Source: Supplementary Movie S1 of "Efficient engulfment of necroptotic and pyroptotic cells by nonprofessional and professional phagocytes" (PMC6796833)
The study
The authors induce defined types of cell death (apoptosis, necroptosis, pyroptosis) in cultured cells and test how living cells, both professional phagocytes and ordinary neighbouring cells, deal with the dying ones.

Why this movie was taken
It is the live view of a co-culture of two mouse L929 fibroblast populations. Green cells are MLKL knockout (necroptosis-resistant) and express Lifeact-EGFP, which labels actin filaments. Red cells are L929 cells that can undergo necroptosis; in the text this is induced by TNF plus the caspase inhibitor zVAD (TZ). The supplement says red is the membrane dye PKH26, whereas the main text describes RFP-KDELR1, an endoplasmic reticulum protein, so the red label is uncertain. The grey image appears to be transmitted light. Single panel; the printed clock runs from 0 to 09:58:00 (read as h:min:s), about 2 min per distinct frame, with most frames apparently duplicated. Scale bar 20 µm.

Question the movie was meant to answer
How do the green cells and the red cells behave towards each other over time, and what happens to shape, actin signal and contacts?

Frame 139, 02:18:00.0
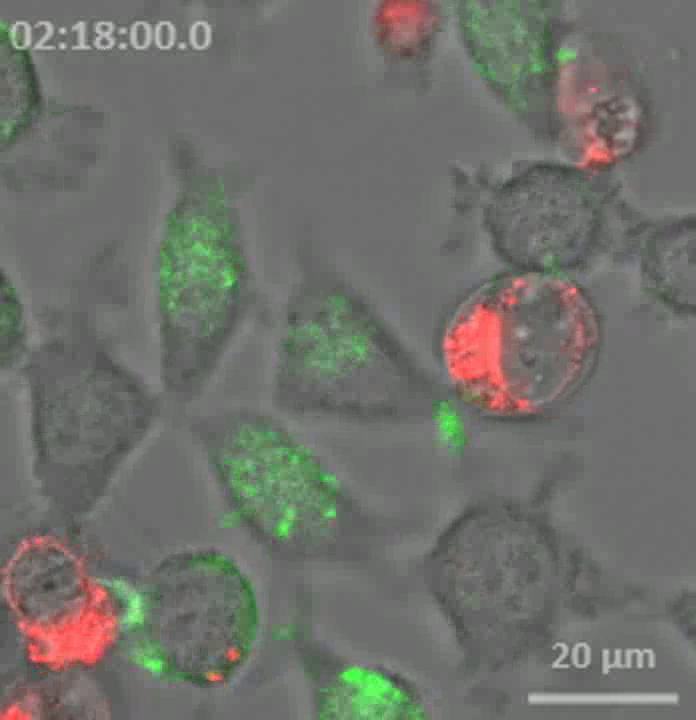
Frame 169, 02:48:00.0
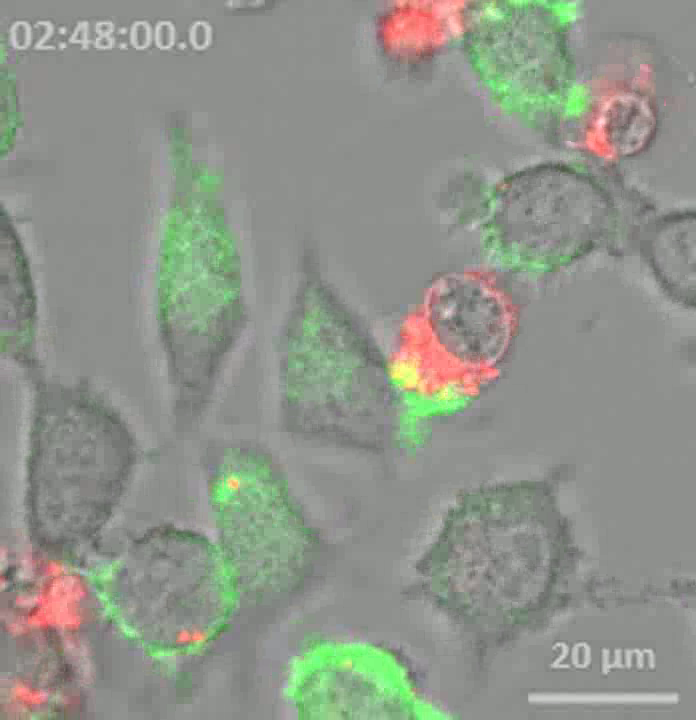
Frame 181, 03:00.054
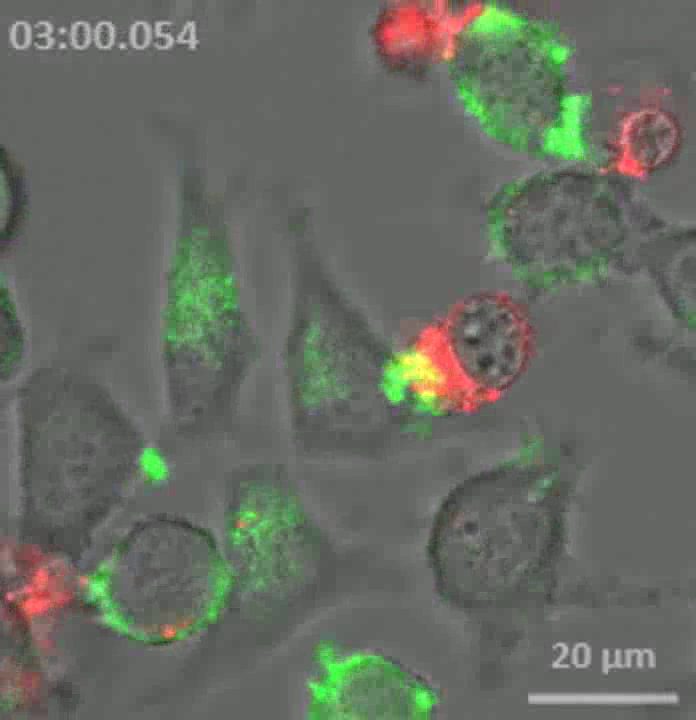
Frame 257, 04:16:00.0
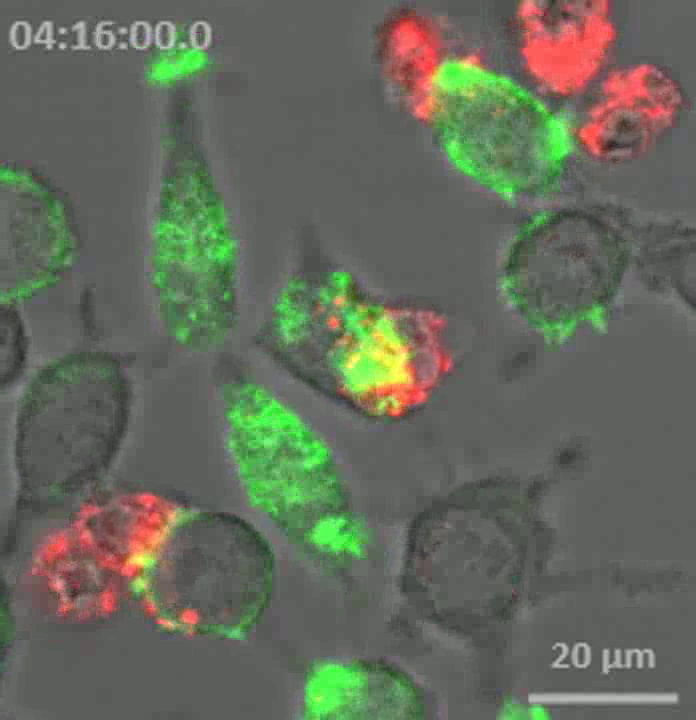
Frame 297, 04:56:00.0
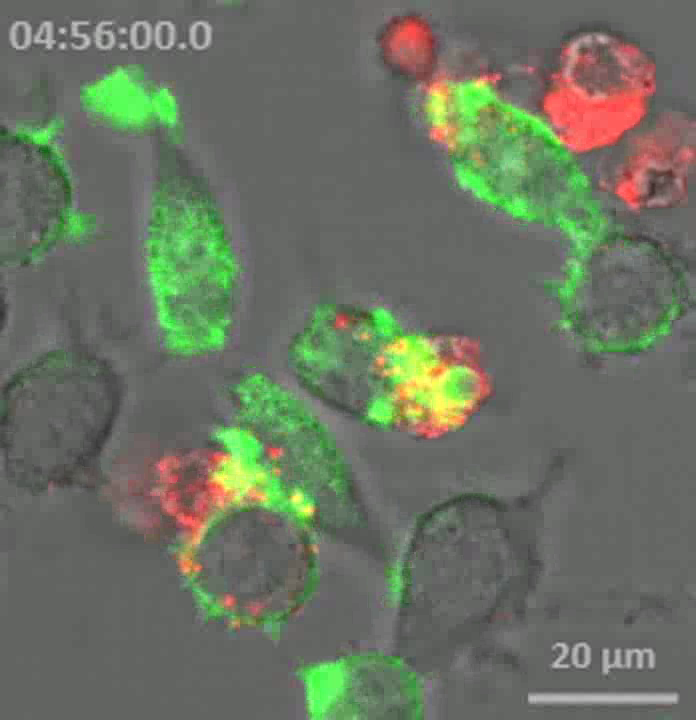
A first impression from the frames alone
Corpse breaks up quickly only after a second non-professional phagocyte pulls on it. Seen: after losing its envelope at about 02:15, the corpse stays in actin-rich contact with the rounded cell for more than two hours and remains a sizeable labelled body. The central cell engages it from about 04:36, and by about 05:31 it is reduced to shreds between the two cells, with puncta in both. The triangular cell, working alone on its own corpse, takes hours and leaves part exposed. Inference: opposed traction from two neighbours may shred a corpse too large for either to swallow, so clearance by fibroblasts could be cooperative. The corpse also shifted toward the central cell before that contact, so the first cell may have presented it to the second. Alternatives: the corpse was already weakening with age, the central cell is simply a stronger eater, or pieces left the focal plane.

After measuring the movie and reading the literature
Two fibroblasts eat one corpse; speed-up untested
One dead fibroblast, held for over two hours by one living neighbour, was covered by actin soon after a second neighbour reached it, but with one such corpse here and mixed speeds among cells eating alone, the movie cannot show that two cells pulling together break corpses up faster.

What cannot be settled comes first. The proposal that opposed pulling by two fibroblasts shreds a corpse faster needs 3D volumes, many age-matched corpses and a force readout. These single-plane movies offer one two-eater corpse in S1 and one in S2.

The sequence in S1 is real. Corpse A collapses at about 02:14, lies against a rounded Lifeact cell for over two hours as a ring-shaped body, and meets the central cell at about 04:40. Its bare red area, almost level before, then falls at about -40 um2/h (range -56 to -10). Puncta in the rounded cell become more frequent, by a coarse count.

'Reduced to shreds' is not confirmed. A neighbouring corpse, B, is still an intact round body at frames 325-349 before blurring out of plane, and A's in-plane red does not decline. What is measured is covering by actin. A's outline shows no lasting stretch: aspect ratio 1.11 before contact, 1.25, then 1.18 after, although the first step would fit pulling.

Single eaters give a mixed answer. The triangular cell brings its corpse to one-quarter bare at 4.87 h, about 2.5 h after lysis, against about 3.5 h for A. But it is the only quick one of four single-eater episodes. The rounded cell stalled, the central cell alone needed about 2.5-3 h for the remaining red body, and the upper cell's group stayed mostly bare past 9 h. These count against my preferred account, that a stronger eater arrived, and I lower it to about 45%. Ageing alone is unlikely, since B beside A stayed round and actin-free to 5.9 h.

In S2 a corpse is deformed between two cells, leaving a small apparent remnant with one. It is then covered within about 0.8 h, mainly by one cell, so number of eaters and speed cannot be separated there.

The source paper already reports two live cells ripping one necroptotic cell apart, and similar splitting and tug-of-war is described between Mueller glia. Fig. S6e shows uptake of necroptotic cells near control under ROCK inhibition, weak evidence against a need for contractile pulling. What remains new is only the untested idea of a rate benefit. I make no claim beyond these corpses.

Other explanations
(1) Two cells pulling speed break-up: about 20%. For: timing; steeper fall after contact; 3 of 4 single-eater episodes slow; small early rise in aspect ratio; S2 corpse deformed between two cells. Against: T alone quicker since lysis; overlapping late slopes; no lasting stretch; ROCK inhibitor left uptake of necroptotic cells at about control (bars read by eye, about 92% NIH3T3, about 117% BMDC), an indirect bulk test in other cells.
(2) Focus and bookkeeping (A and B confused, single plane, hand tracks, red covered rather than lost): about 25% as main cause. For: B leaves the plane, red not lost. Against: trend in A kept its sign in all 24 settings.
(3) Ageing of the corpse: about 10%. Against: B, collapsed beside A at about the same time, stays round with bare fraction 0.96-1.00 to 5.9 h; 1 of 1.
(4) Presentation of A by the first cell: not testable; the drift check followed a moving cell.

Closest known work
Nearest: PMC6796833 (source, opened): same cells, two live neighbours rip a necroptotic cell apart; no rate claim. PMC10820749 (opened): zebrafish Mueller glia fragment a dying cell and distribute pieces, 'tug-o'-war' between two glia; apoptotic cells in vivo. PMC13522565 (opened in passages): cooperative epithelial clearance through pushing arms, citing Hoijman 2021, which was not found in search. PMC6695441 (passages only): general non-professional phagocytosis. PMC11838726 (abstract opening only): target tension and trogocytosis. Left as new: only the untested idea that a second eater raises the rate.

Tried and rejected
Exact-duplicate test found none. First drift call failed; the repeat followed a moving cell and is unusable. Puncta counts are coarse. Whole-quadrant red and the whole upper-group area mix corpses. Aspect ratio is in-plane, with hand-set tracks and includes covered red. My earlier statement that S2 gives 0 of 1 for a speed-up is withdrawn as not testable. Searches found no measurement of rate against number of attached eaters, in titles and abstracts only.

